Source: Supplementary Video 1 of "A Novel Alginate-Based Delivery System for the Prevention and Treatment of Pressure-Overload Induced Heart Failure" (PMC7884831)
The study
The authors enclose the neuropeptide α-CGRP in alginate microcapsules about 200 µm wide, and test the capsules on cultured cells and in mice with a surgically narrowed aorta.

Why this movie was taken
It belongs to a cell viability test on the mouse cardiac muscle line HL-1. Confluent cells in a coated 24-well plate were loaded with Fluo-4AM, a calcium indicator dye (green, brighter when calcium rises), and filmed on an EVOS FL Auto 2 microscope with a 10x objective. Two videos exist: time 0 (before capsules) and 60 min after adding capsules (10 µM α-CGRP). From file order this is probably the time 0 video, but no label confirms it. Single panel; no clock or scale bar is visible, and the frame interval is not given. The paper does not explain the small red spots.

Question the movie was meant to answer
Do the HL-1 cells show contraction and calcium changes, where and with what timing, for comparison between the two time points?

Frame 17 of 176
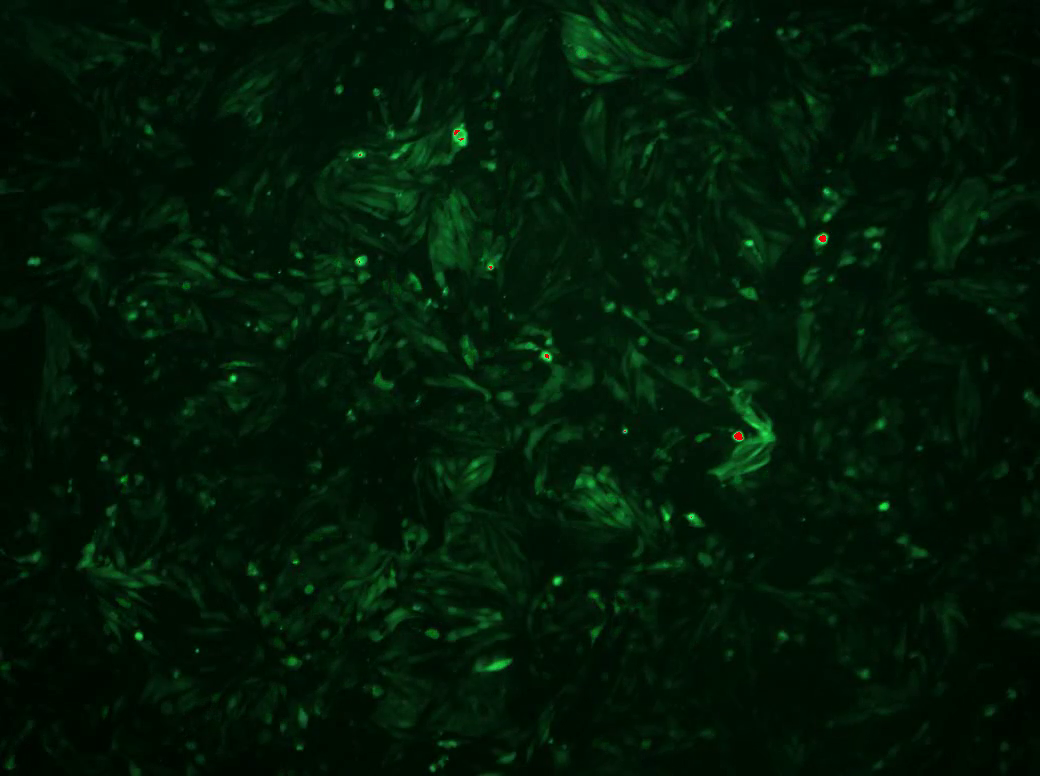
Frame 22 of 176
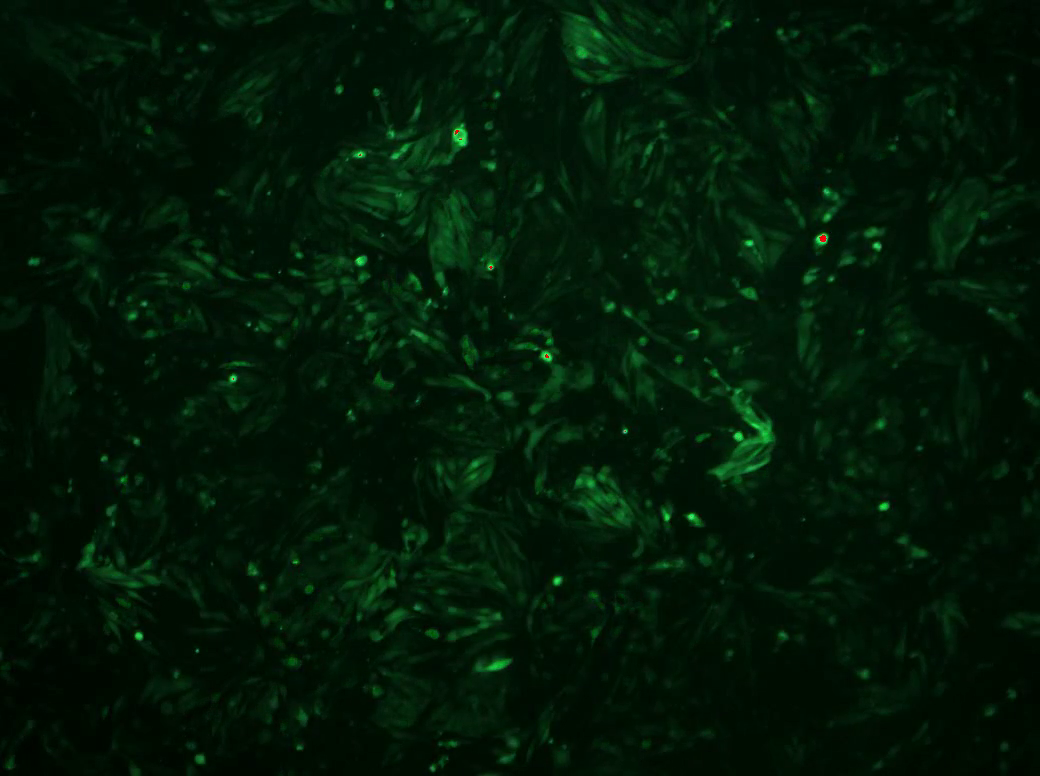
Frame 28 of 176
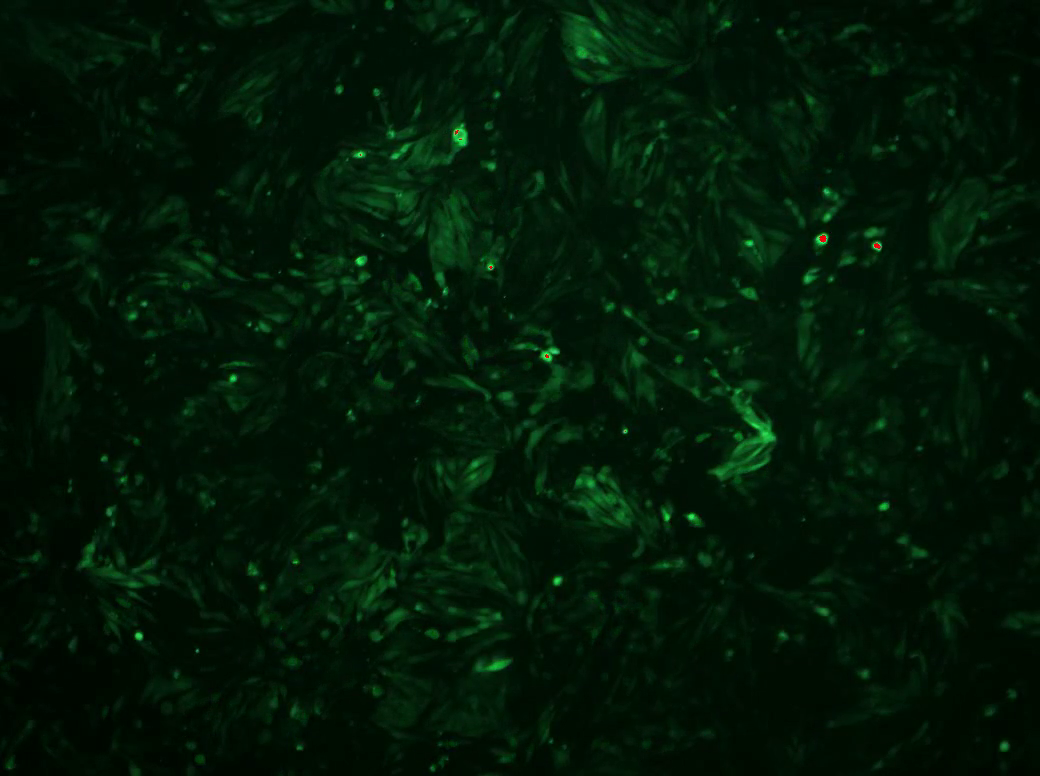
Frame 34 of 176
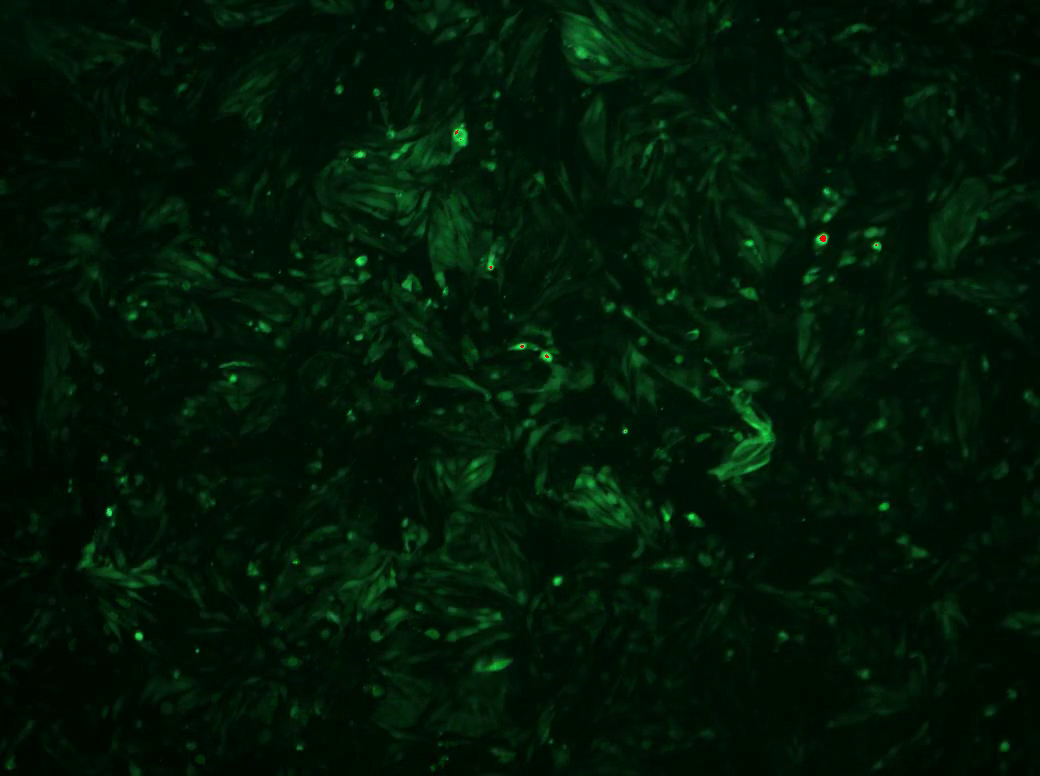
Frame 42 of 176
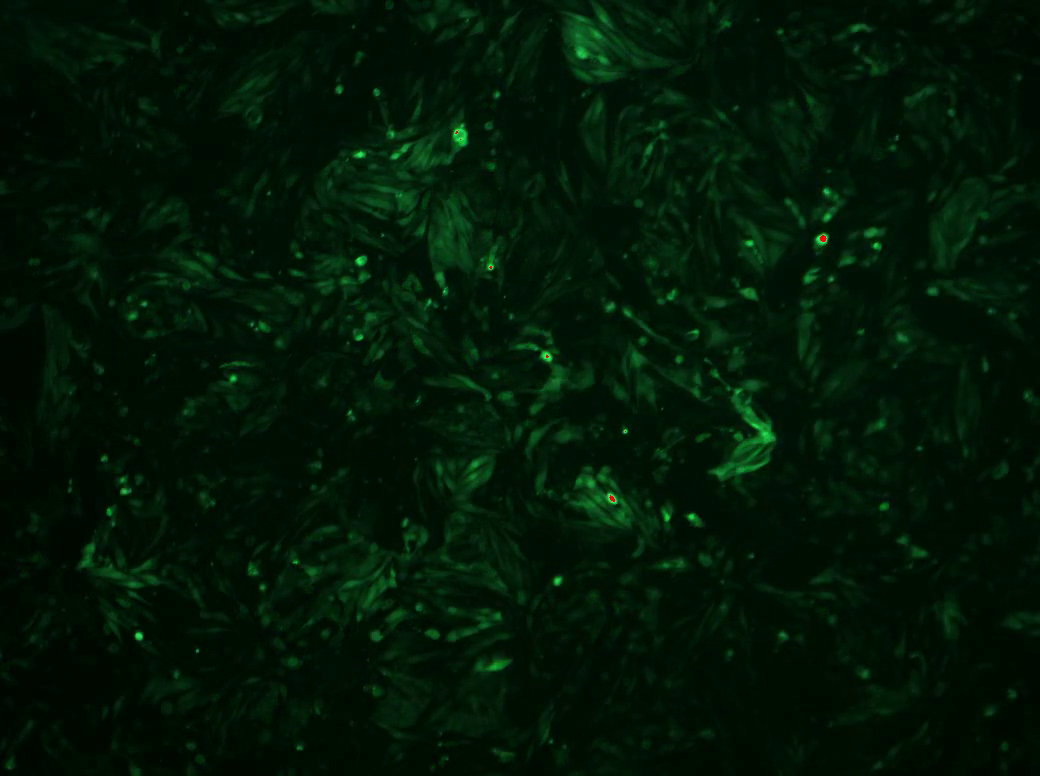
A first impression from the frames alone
Separated HL-1 oscillators speed up cycle by cycle as their calcium floor rises. Seen: the crook cell rises at 14, 61, 100, 132 and 161 (gaps 47, 39, 32, 29) and its floor ends about a third higher. The fan cell rises at 38, 75, 105 and about 129 (gaps 37, 30, about 25). The companion rises near 24, 61, 101 and 126, so its last gap is also the shortest, though its first two do not shorten. Where the shortening is clear, each gap is roughly 0.8 to 0.9 of the one before. Established: oscillation frequency generally rises with calcium influx, store refilling rate or depolarisation. Inference: a slowly accumulating drive, such as store loading, falling calcium extrusion or light stress, acts on several unconnected cells. Similar fractional shortening in cells with different periods would suggest one common slow variable. The paper is not known to describe this drift.

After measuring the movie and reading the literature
Some heart-line cells pulse faster, then stay bright
In a dish of mouse heart-line cells, three cells give calcium pulses that come closer together while their resting brightness rises, two of the three stop pulsing and stay bright, and about a third of the other regularly pulsing cells also speed up while most do not.

Cultured HL-1 cells loaded with Fluo-4 pulse on their own, each with its own rhythm. In three of three named cells the pulses come closer together while the level between pulses rises. Bright cores clip, so I measured rim pixels that never clip: the crook cell's gaps are 47, 38, 33 and 28 frames, the fan cell's 37, 29 and 26, the companion's 41, 34 and 30. The companion thus shortens throughout. Drift is under a pixel, surrounding rings rise far less, and cells such as (549,341) keep about 30 frames, so the frame clock is steady.

The pulses also shrink. Two of the three, fan and companion, settle on a bright plateau. An hour later all three sites are bright and still, although a bright site could be a dying cell.

Across the field this is a minority habit. Ten of 31 regular cells end with a gap below 0.8 of the first, against 3.3 expected; three lengthen comparably. The average is 0.91 (p = 0.0055), and five of 21 long trains shorten monotonically against none lengthening. Several results go the other way. A looser filter is not significant (p = 0.19). Floor and gap changes are not significantly correlated. The 60-min movie shows little trend, but does not differ significantly from this one. Ten of 162 sites end on a plateau, but running the test backwards in time gives four. And (772,437) reaches a plateau at a constant gap of 12-13 frames, so a rising floor does not always bring speeding up.

What drives the change is untested. A drive that shortens all periods equally is contradicted by steady cells. A shared drive felt unequally is not excluded: several cells near the crook cell also shorten, although shortening is not spatially clustered. Rising calcium load is my preferred reading, at about even odds. Recovery from washing is the main rival: 130 of 352 sites start bright and fade, and Methods say cells were viewed immediately after the wash. Light and dye stress cannot be separated without timed, low-light and no-capsule recordings.

The source paper uses the films as a viability check and shows two stills in Figure 1F. The sequence is known: in cardiac models, and myocyte experiments they cite, more calcium gives faster oscillation and then a permanently high state. What remains new is small: a few HL-1 cells show it with nothing imposed during filming. It does mean that the 0-min recording is not a stationary baseline.

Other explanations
1. Recovery from the wash or start of recording (25%). For: 130 of 352 sites begin over 30% above their later level, against 9 of 267 in video2; cells were viewed immediately after washing; little trend in video2. Against: shortening persists after frame 40 (p 0.025); two named cells end bright. It may be the trigger of the main explanation.
2. Light or dye stress, or dying cells (15%). For: final bright, partly clipped sites; fluo-4 AM can induce spikes in neurons. Against: video2, as many frames, shows no floor rise. Not testable here.
3. Chance selection from irregular oscillators (7%). For: looser filter p 0.19. Against: p 0.0055, 5 of 21 against 0.
4. Clipping, focus, stray light, frame timing (3%). Against: never-red rim pixels, rings, registration, steady cells. Slow Z drift is excluded only by overall sharpness.

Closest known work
NEAREST, opened by passage: PMC7537911 (Marchena 2020). Same: as load rises a cardiac cell goes from rest to oscillation to a permanently open, high-calcium state, with shorter period at higher load; it cites Stevens et al. (not opened) for ventricular myocytes. Differs: load is set, not drifting; mostly models; ~1 s waves; not HL-1. Left as new: only that three HL-1 cells show shortening gaps on a rising floor with no change imposed during filming, two reaching a plateau.
PMC7058634 (opened by passage): minimal cardiomyocyte oscillator model; no cycle-by-cycle drift in the passages read.
PMC2835761 (opened by passage): fluo-4 AM induces calcium spikes in SCN neurons, frequency rising with dye in 37 of 76 cells; neurons, no progressive shortening in passages read.
PMC10754692 (abstract only): IP3-driven intervals gradually lengthen, opposite sign.
PMC3967686 (abstract only): high potassium raises wave frequency in interstitial cells; imposed.
PMC3596315 (abstract only): fluo-4 in paced HL-1 cultures; not spontaneous drift.

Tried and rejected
Rejected: clipping as the source of the timing; frame-clock drift; XY drift; stray light as the whole floor rise.
Withdrawn from my first draft: that neighbours in the crook bundle keep a constant rhythm to the end. (772,437) keeps 12-13 only to about frame 101, then sits on a plateau; (735,450) fades too but lies 13 px from the crook cell and may be contaminated; (741,469) and (762,459) shorten.
Not supported: field-wide gap-floor correlation; accelerating cells being those bright at 60 min; difference between movies; spatial clustering. Plateau detector has false positives: 4 of 162 reversed.
Failed calls: 1 (memory, partial) and 10 (syntax). Ten searches found no HL-1 report of the drift.

